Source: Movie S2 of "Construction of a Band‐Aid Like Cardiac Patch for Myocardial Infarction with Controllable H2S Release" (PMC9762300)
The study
The authors make a heart patch from electrospun bovine serum albumin (BSA) fibres, with a central hydrogen sulfide-releasing part and an outer part carrying black phosphorus nanosheets. They test its mechanics, its adhesion, its compatibility with cells and its effects in rats with myocardial infarction.

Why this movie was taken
It belongs to the mechanical tests of the plain BSA scaffold as a support for heart muscle cells. Cardiomyocytes (neonatal rat primary cells in the paper's related live/dead assay; not restated for this movie) were stained with Calcein-AM (green, live cells) and propidium iodide (PI, red, dead cells) and viewed by fluorescence microscopy. There is a single field. It appears to be a camera recording of a computer screen, with software controls at the edges, and the framing shifts between the first and last frames, so whole-picture shifts may come from the camera. Scale, frame interval and real duration are not given. The scaffold is inferred from the text, not labelled.

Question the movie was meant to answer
How do the stained cardiomyocytes behave over time on this scaffold, and is there any movement within the cell layer itself?

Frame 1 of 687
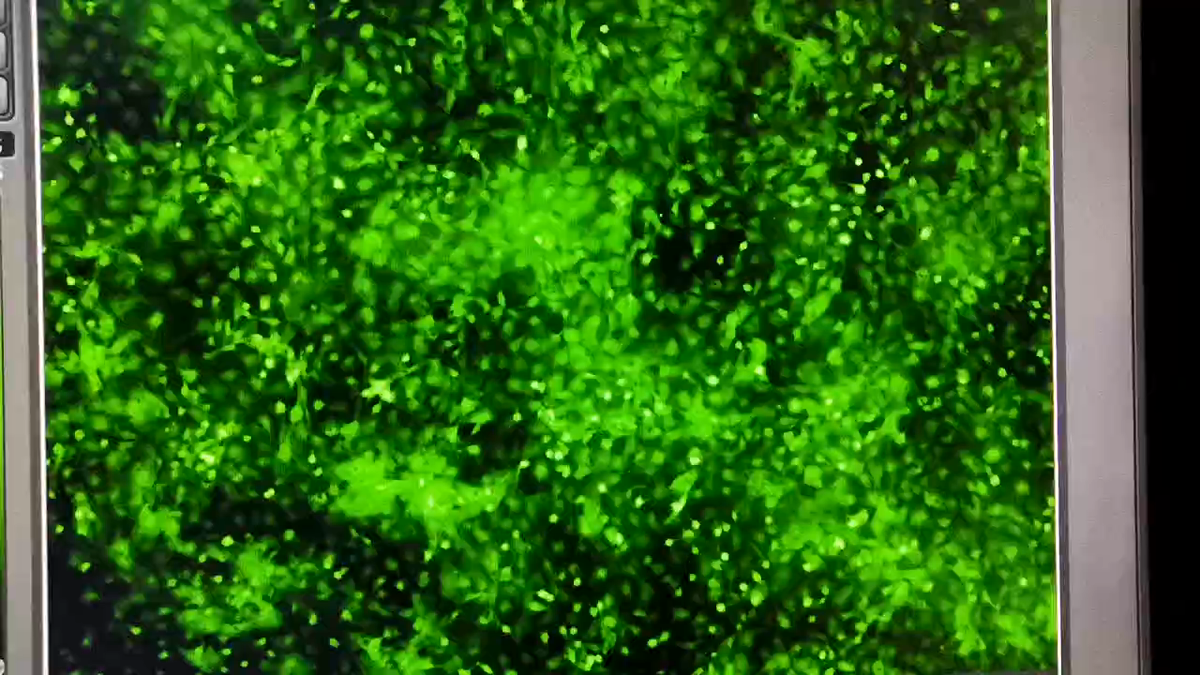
This is a living layer of heart muscle cells, probably neonatal rat cardiomyocytes, on what the text implies is a mat of electrospun albumin fibres. Living cells take up Calcein-AM, cut it with their esterases and trap the fluorescent product behind an intact membrane, whereas PI enters only cells whose membrane has failed. In other cultures, neonatal cardiomyocytes grip their substrate through focal adhesions, join through adherens and gap junctions, and beat spontaneously; calcium release drives the sarcomeres, and coupling lets neighbours shorten together. The test is whether this layer moves by itself and whether a compliant support gives with it. Calcein reports viability rather than calcium, so contraction should appear as cells shifting relative to one another, distinct from whole-picture camera shifts.

At the start most visible cells are alive, retaining calcein throughout a dense but uneven layer. Spread, angular or elongated cells merge into crowded patches, where contact could allow coupling, while small, rounded, very bright cells lie in the sparser areas and are probably weakly attached. Blurred cells beside sharp ones suggest several depths, as on a fibrous mat. I see no clear PI-positive cells, though that channel may not be displayed. One frame cannot show beating, and calcein alone cannot separate myocytes from fibroblasts.

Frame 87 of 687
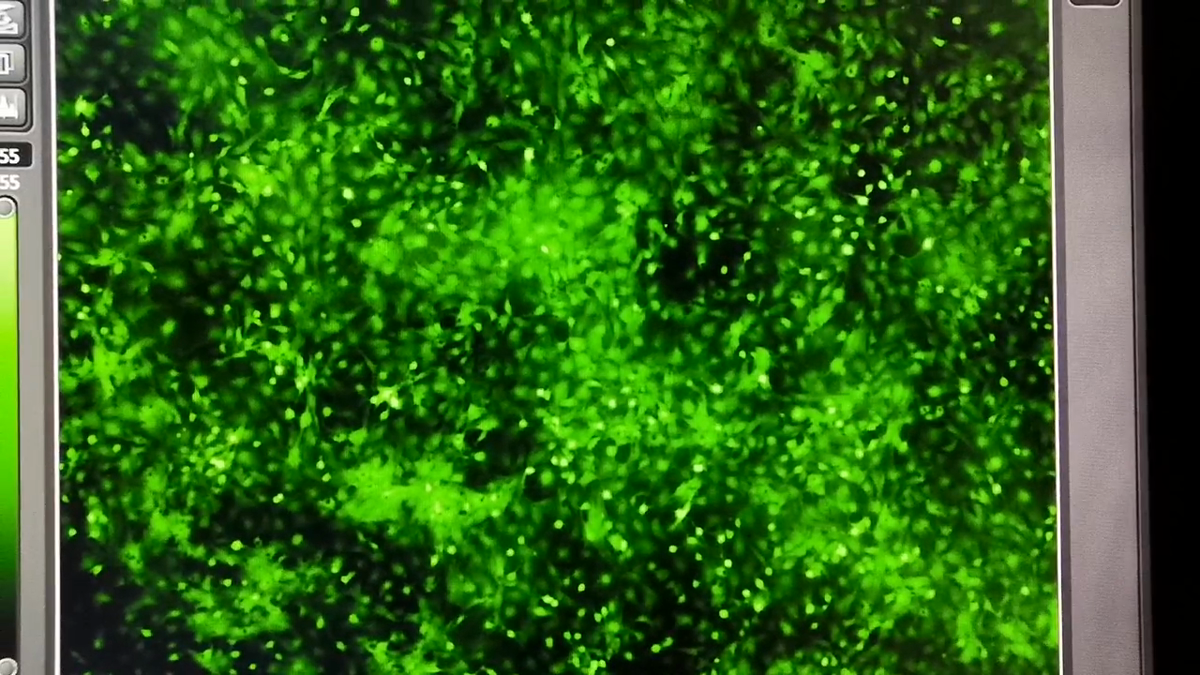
The layer is alive and something in it is moving: the soft, out-of-focus glow of the central dense patch sways rhythmically, while sharply focused cells stay still. The flank facing the smaller neighbouring dense patch brightens as the opposite flank dims, and then the pattern reverses. Three sways occur, each lasting about 29 frames. Calcein does not report calcium, and the flanks change oppositely, so labelled material is probably shifting rather than brightening. The grey surround of the image does not pulse, so the sway is not camera motion or exposure.

The simplest reading is that cells or mat at another depth are being carried by beating myocytes. Neonatal cultures do beat in rhythm, one at 129 beats per minute (PMC3440323); here the rate would be near one per second at ordinary video speed, which is not stated. Sharp cells keep their neighbours, so this plane is either firmly held or not contractile. A loose mat rocked by something else, or a stray reflection, could also sway. The missing PI signal remains weak evidence against death, because the display scale appears to belong to calcein alone.

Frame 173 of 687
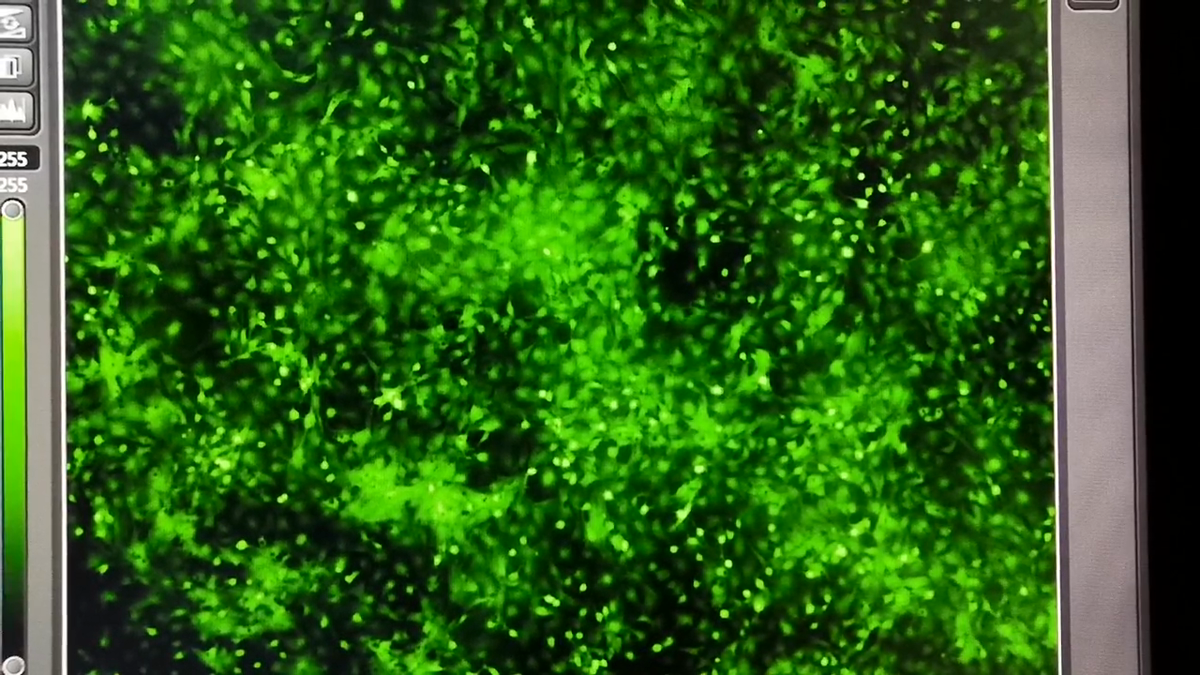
The glow keeps its rhythm: blurred light in the central dense patch swings toward the neighbouring patch and back three more times, at steady intervals of about 29 to 30 frames. So regular a cycle fits a paced process such as spontaneous beating better than random jostling of the dish. The shift is small, roughly half the width of a rounded cell, and shows as the two flanks of the patch brightening in turn.

Sharply focused cells do not join in. In the sparser region, thin processes, clusters and single rounded cells keep their spacing through each sway, and their small inward displacement follows the monitor's edges, so it belongs to the camera. Cells neither migrate nor detach, and they keep their calcein. The moving material therefore probably lies above or below the focused cells, perhaps where the sheet or mat is freer to yield, although no frame shows its fibres.

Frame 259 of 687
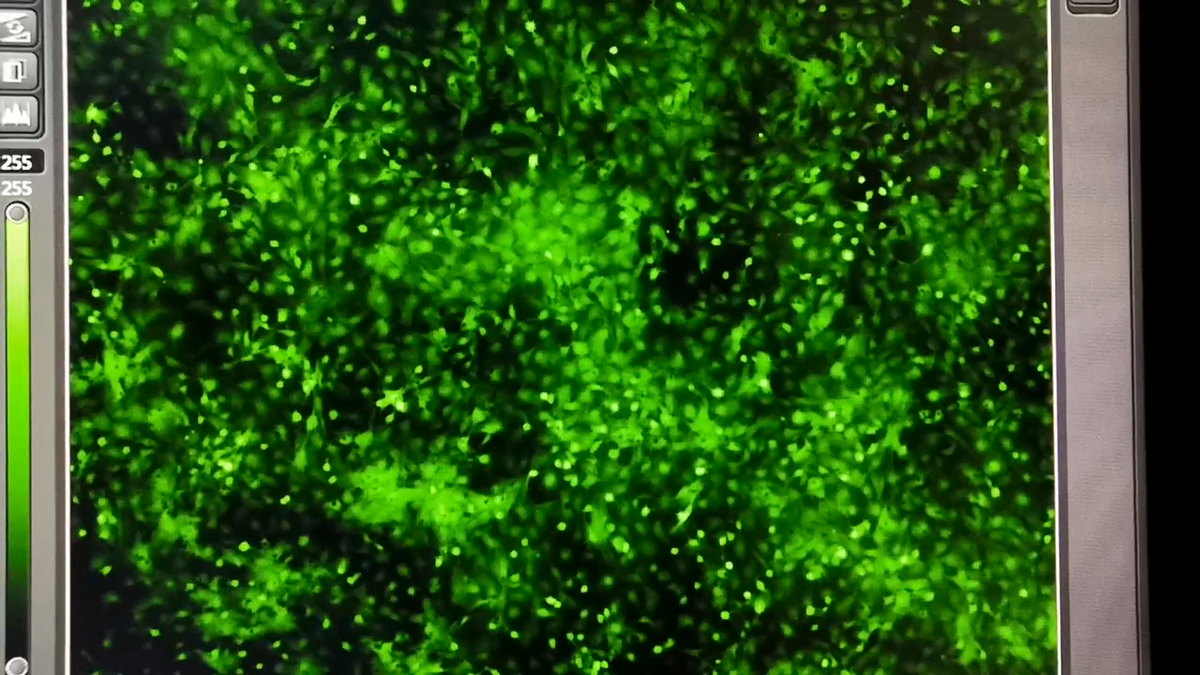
The rhythm pauses and then resumes more slowly. The glow of the central dense patch lingers on the flank away from its neighbour, so one cycle stretches to about 43 frames, and the next lasts about 36, compared with about 29 before. If this is beating, a pacemaker region has skipped or slowed; a stall in the microscope's live view, or uneven camera timing, could look alike. Sharp cells keep their spacing throughout, including the branching chain in the sparser region and the cells bordering the gap beside the central patch.

Calcein fluorescence also drops early in this interval, by about 15% in cells of middling brightness within some 20 frames, while the grey surround of the image stays steady. The dimming is therefore in the displayed cell image rather than the recording camera. It affects the whole layer together, so a change in lamp or microscope exposure is likelier than membranes failing all at once. Whether the dimming and the slower rhythm share a cause cannot be told here.

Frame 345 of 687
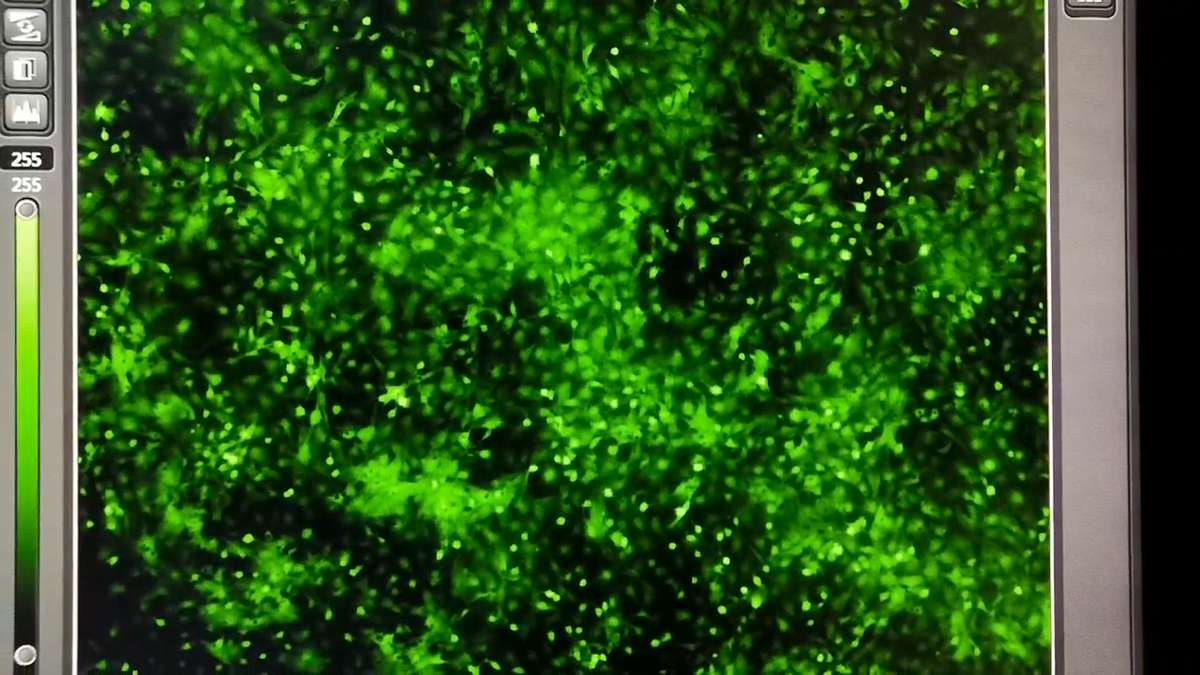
The slower rhythm continues: the central patch's glow swings toward its neighbour twice, about 36 frames apart, and returns to the opposite flank by the end. Hazy areas elsewhere in the layer change in step, some brightening as others dim according to which of their edges they are. That is what one blurred sheet shifting along a single axis would produce; poorly coupled islands beating separately should drift out of step.

Sharply focused cells do not take part. In the sparser region, the branching chain, the tight bright cluster below it and the single rounded cells hold their spacing, and their small inward drift follows the screen borders. Focused cells may be pinned to a stiffer part of the support, or may be fibroblasts or quiescent myocytes, while the blurred material is freer to move. Continued calcein retention supports viability, and the sway is indirect evidence that something in the culture still contracts.

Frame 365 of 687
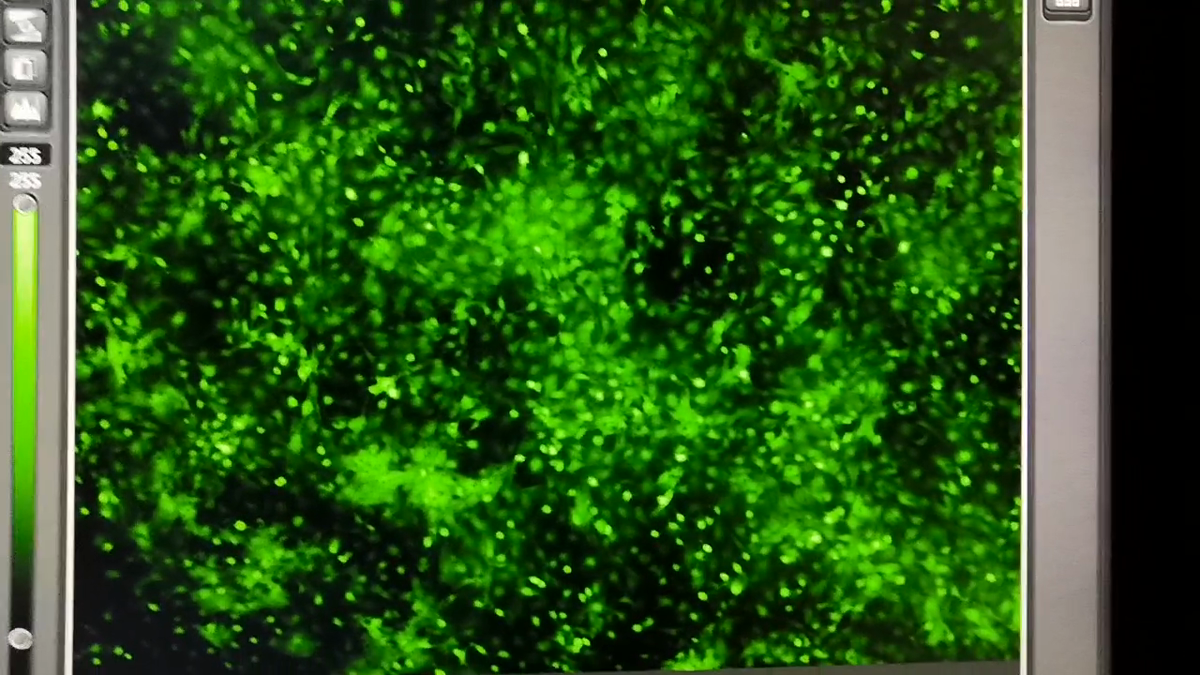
One more sway occurs here: the glow of the central patch swings from its far flank toward the neighbouring patch and is about halfway back at the end. Living cells on both sides also shift inward, but only as far as the screen borders do, and the field shrinks in height as well as width, as when a camera backs away. The sway is separate, because it appears as light moving across the patch relative to cells that keep their places.

Beside the dense patch near the right border, a pair of ring-like cells keeps its spacing from each other, the patch margin and the rounded cells in the adjoining gap, so no local twitch is visible among focused cells. Cells look slightly smeared at the end, but the control digits double too, so this is camera shake and not shortening. Calcein stays in the cells; whether the swaying material consists of contracting myocytes or is merely carried by them remains open.

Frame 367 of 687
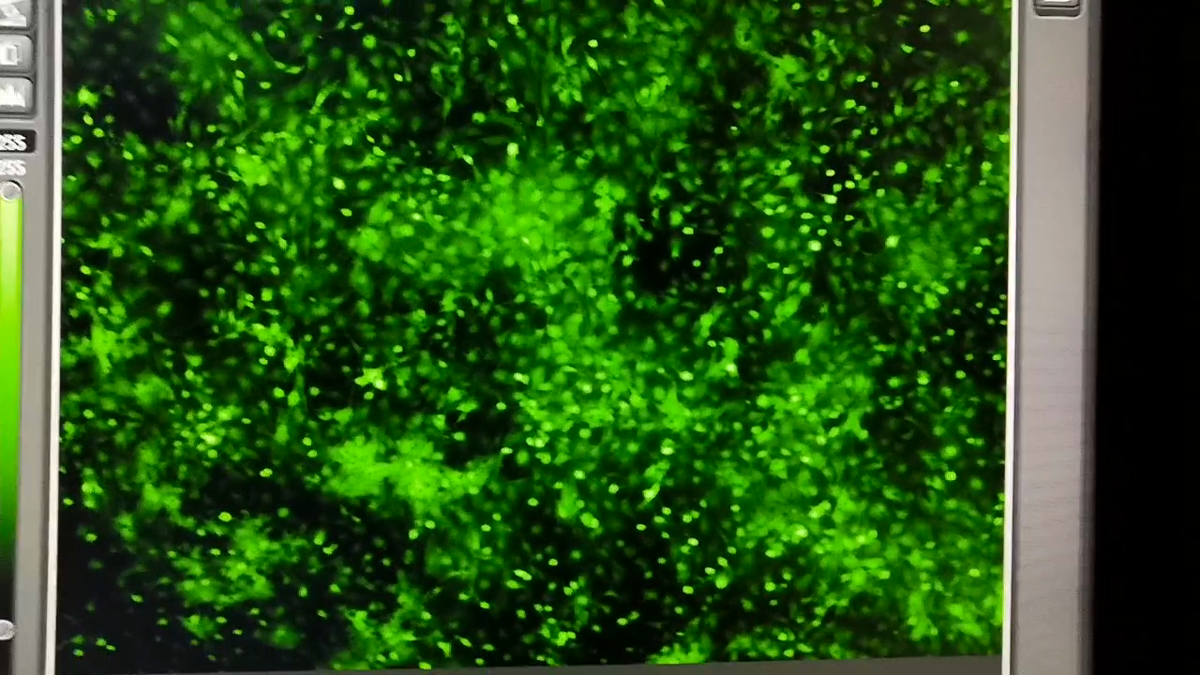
The focused cell layer did not contract in these two frames. Living cells across the field jump together, fast enough to resemble the onset of a beat, so direction and pattern have to decide. Cells lower in the field move slightly farther sideways than those higher up, but the straight screen borders tilt by about the same amount, so the camera's jerk explains it. Beside the dense patch near the right border, the ring-like pair keeps its spacing from the patch margin and the rounded cells in the gap.

The slow sway of the out-of-focus glow is near mid-return, and two frames are only about a twentieth of its cycle, too short to judge it through the shake. The contrast is useful: camera shake displaces cells and borders together, whereas the sway moves blurred light across cells that stay still. Calcein stays inside the cells as they regain crisp outlines.

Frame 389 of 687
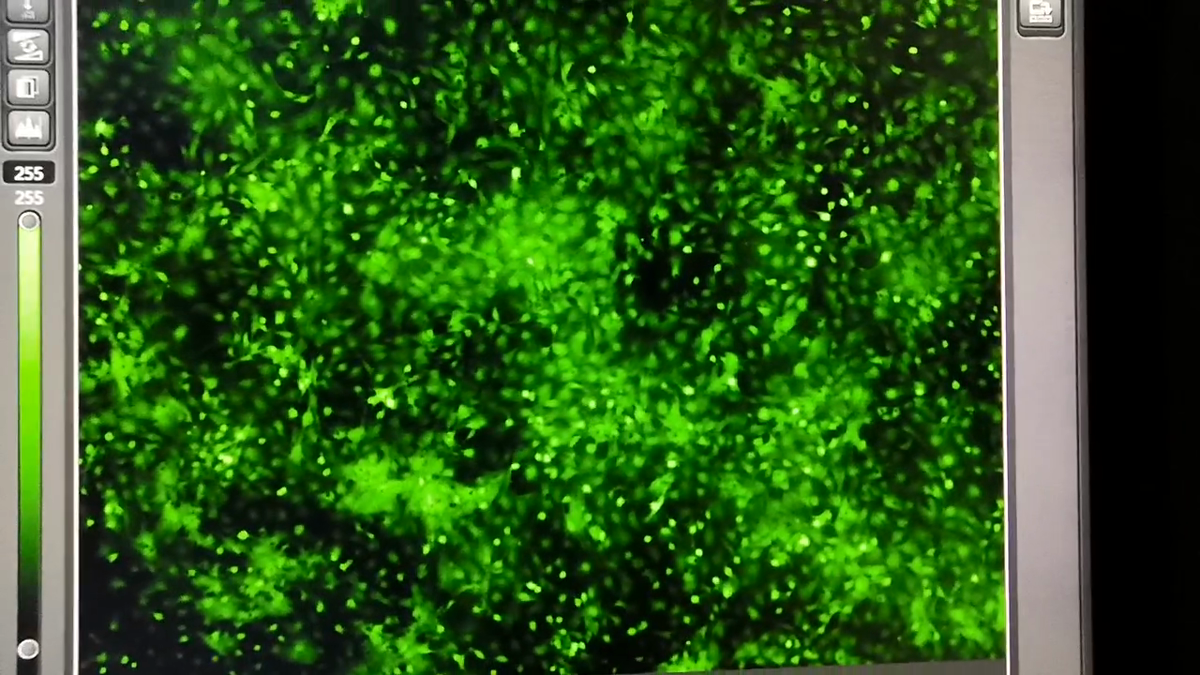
The glow of the central patch completes another swing toward the neighbouring patch, crossing the middle at about frame 380, and then rests there. The rhythm carries on through a large movement of the camera, and the same parts of the cell layer brighten and dim as before, so the sway belongs to the specimen image and not to a reflection fixed in the camera.

Focused cells show no contraction of their own. They drift to one side and back, but the screen border reverses with them. In the sparser region, the branching chain, the tapered cell hanging below it and the bright cluster beside it hold their spacing as the glow sways. If myocytes drive the movement, their force is not visibly passed to this focused plane, perhaps because it is anchored or lies apart from them. Cells look crisper and brighter at the end, with the grey surround brightening too, so camera exposure explains much of that change.

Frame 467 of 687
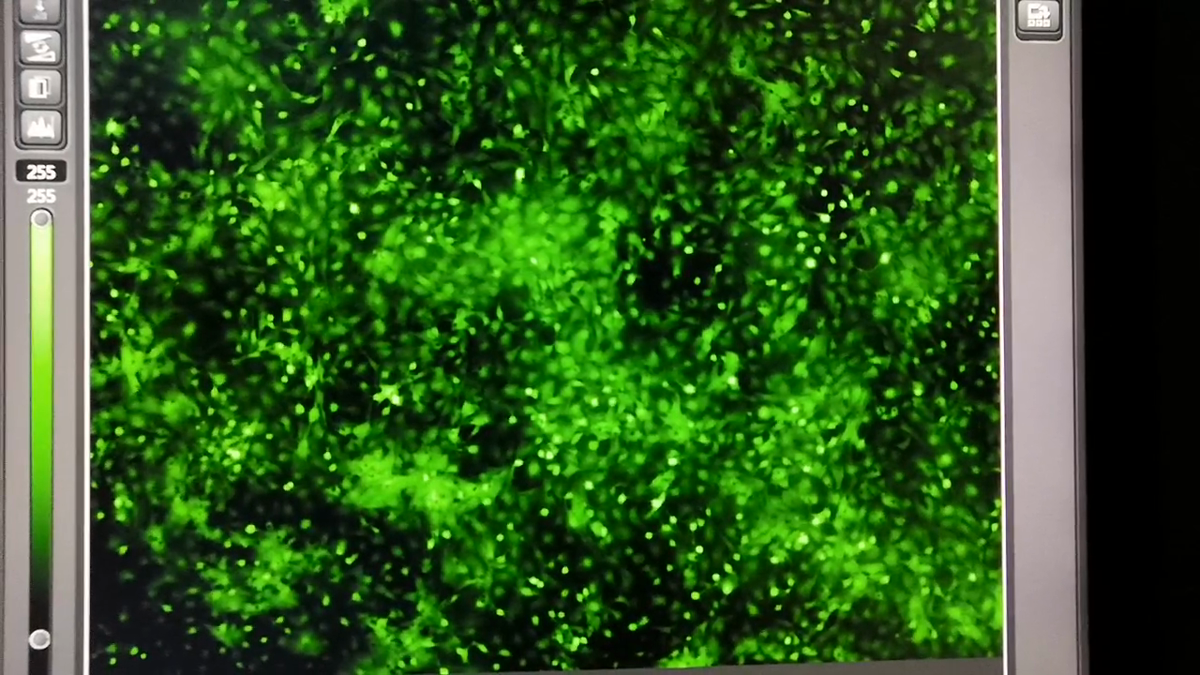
The glow sways on, swinging toward the neighbouring patch twice, about 36 frames apart after one slightly longer cycle. Small variations in cycle length are normal in spontaneously beating cultures, and they argue against a short recording looping on the screen. The movement is strongest at the two flanks of the central patch, where a bright blurred mass has steep edges, and weaker elsewhere.

Focused cells stay put. Cells on the far left move inward more than those on the right, but the left screen border and its controls move too, and beside the right-hand dense patch the ring-like pair, the branched cell and the rounded cells in the gap hold their spacing. The steady shapes also argue against sustained contracture: calcium-overloaded or energy-starved myocytes, in other cultures, hypercontract and stay round, whereas the spread cells here stay spread. The layer therefore looks viable, with rhythmic movement confined to its out-of-focus component.

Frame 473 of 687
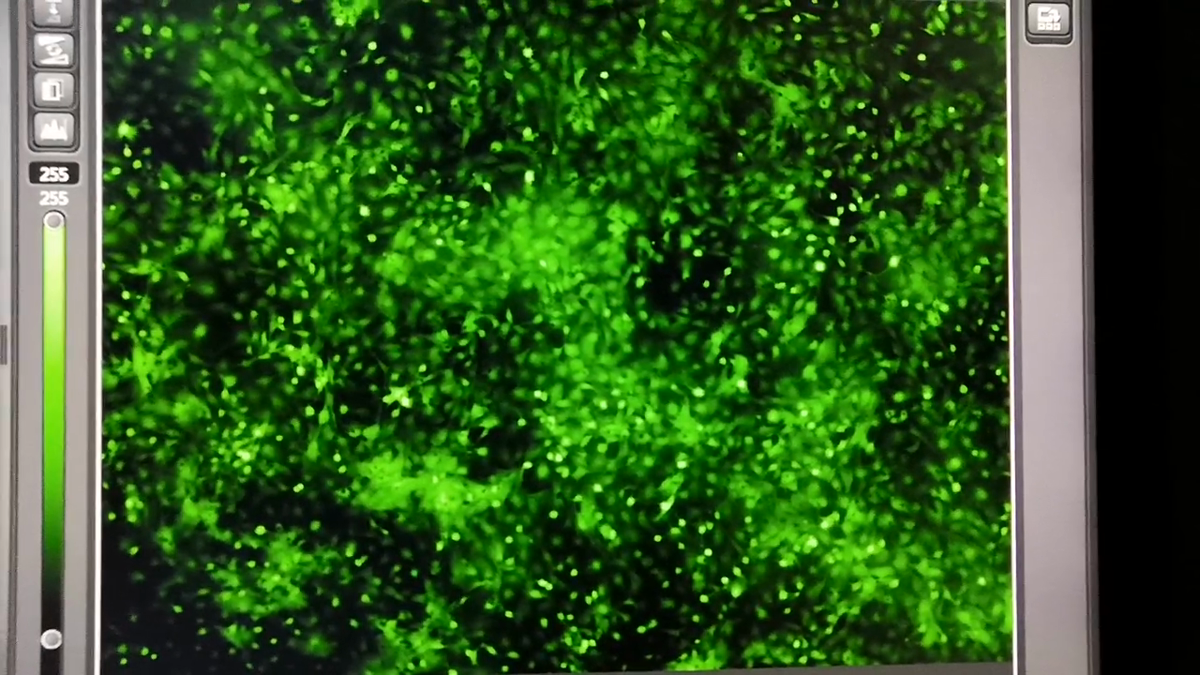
The glow is on its slow return, drifting from the flank near the neighbouring patch back through the middle. This interval is only about a sixth of a cycle, so it shows part of one sway and no complete beat. Living cells are carried sideways in uneven steps, but the screen border takes the same steps, and their slight crowding from top to bottom is matched by the control slider, so camera angle or distance explains both.

Beside the right-hand dense patches, a rounded dark gap with one bright cell on its rim offers a local check. Cells bordering a gap have fewer neighbours to resist them, so a contracting patch in this plane would probably widen or distort it; the gap keeps its shape. Force is therefore not visibly reaching the focused cells here, while blurred material nearby is moving. Calcein retention continues to support viability.

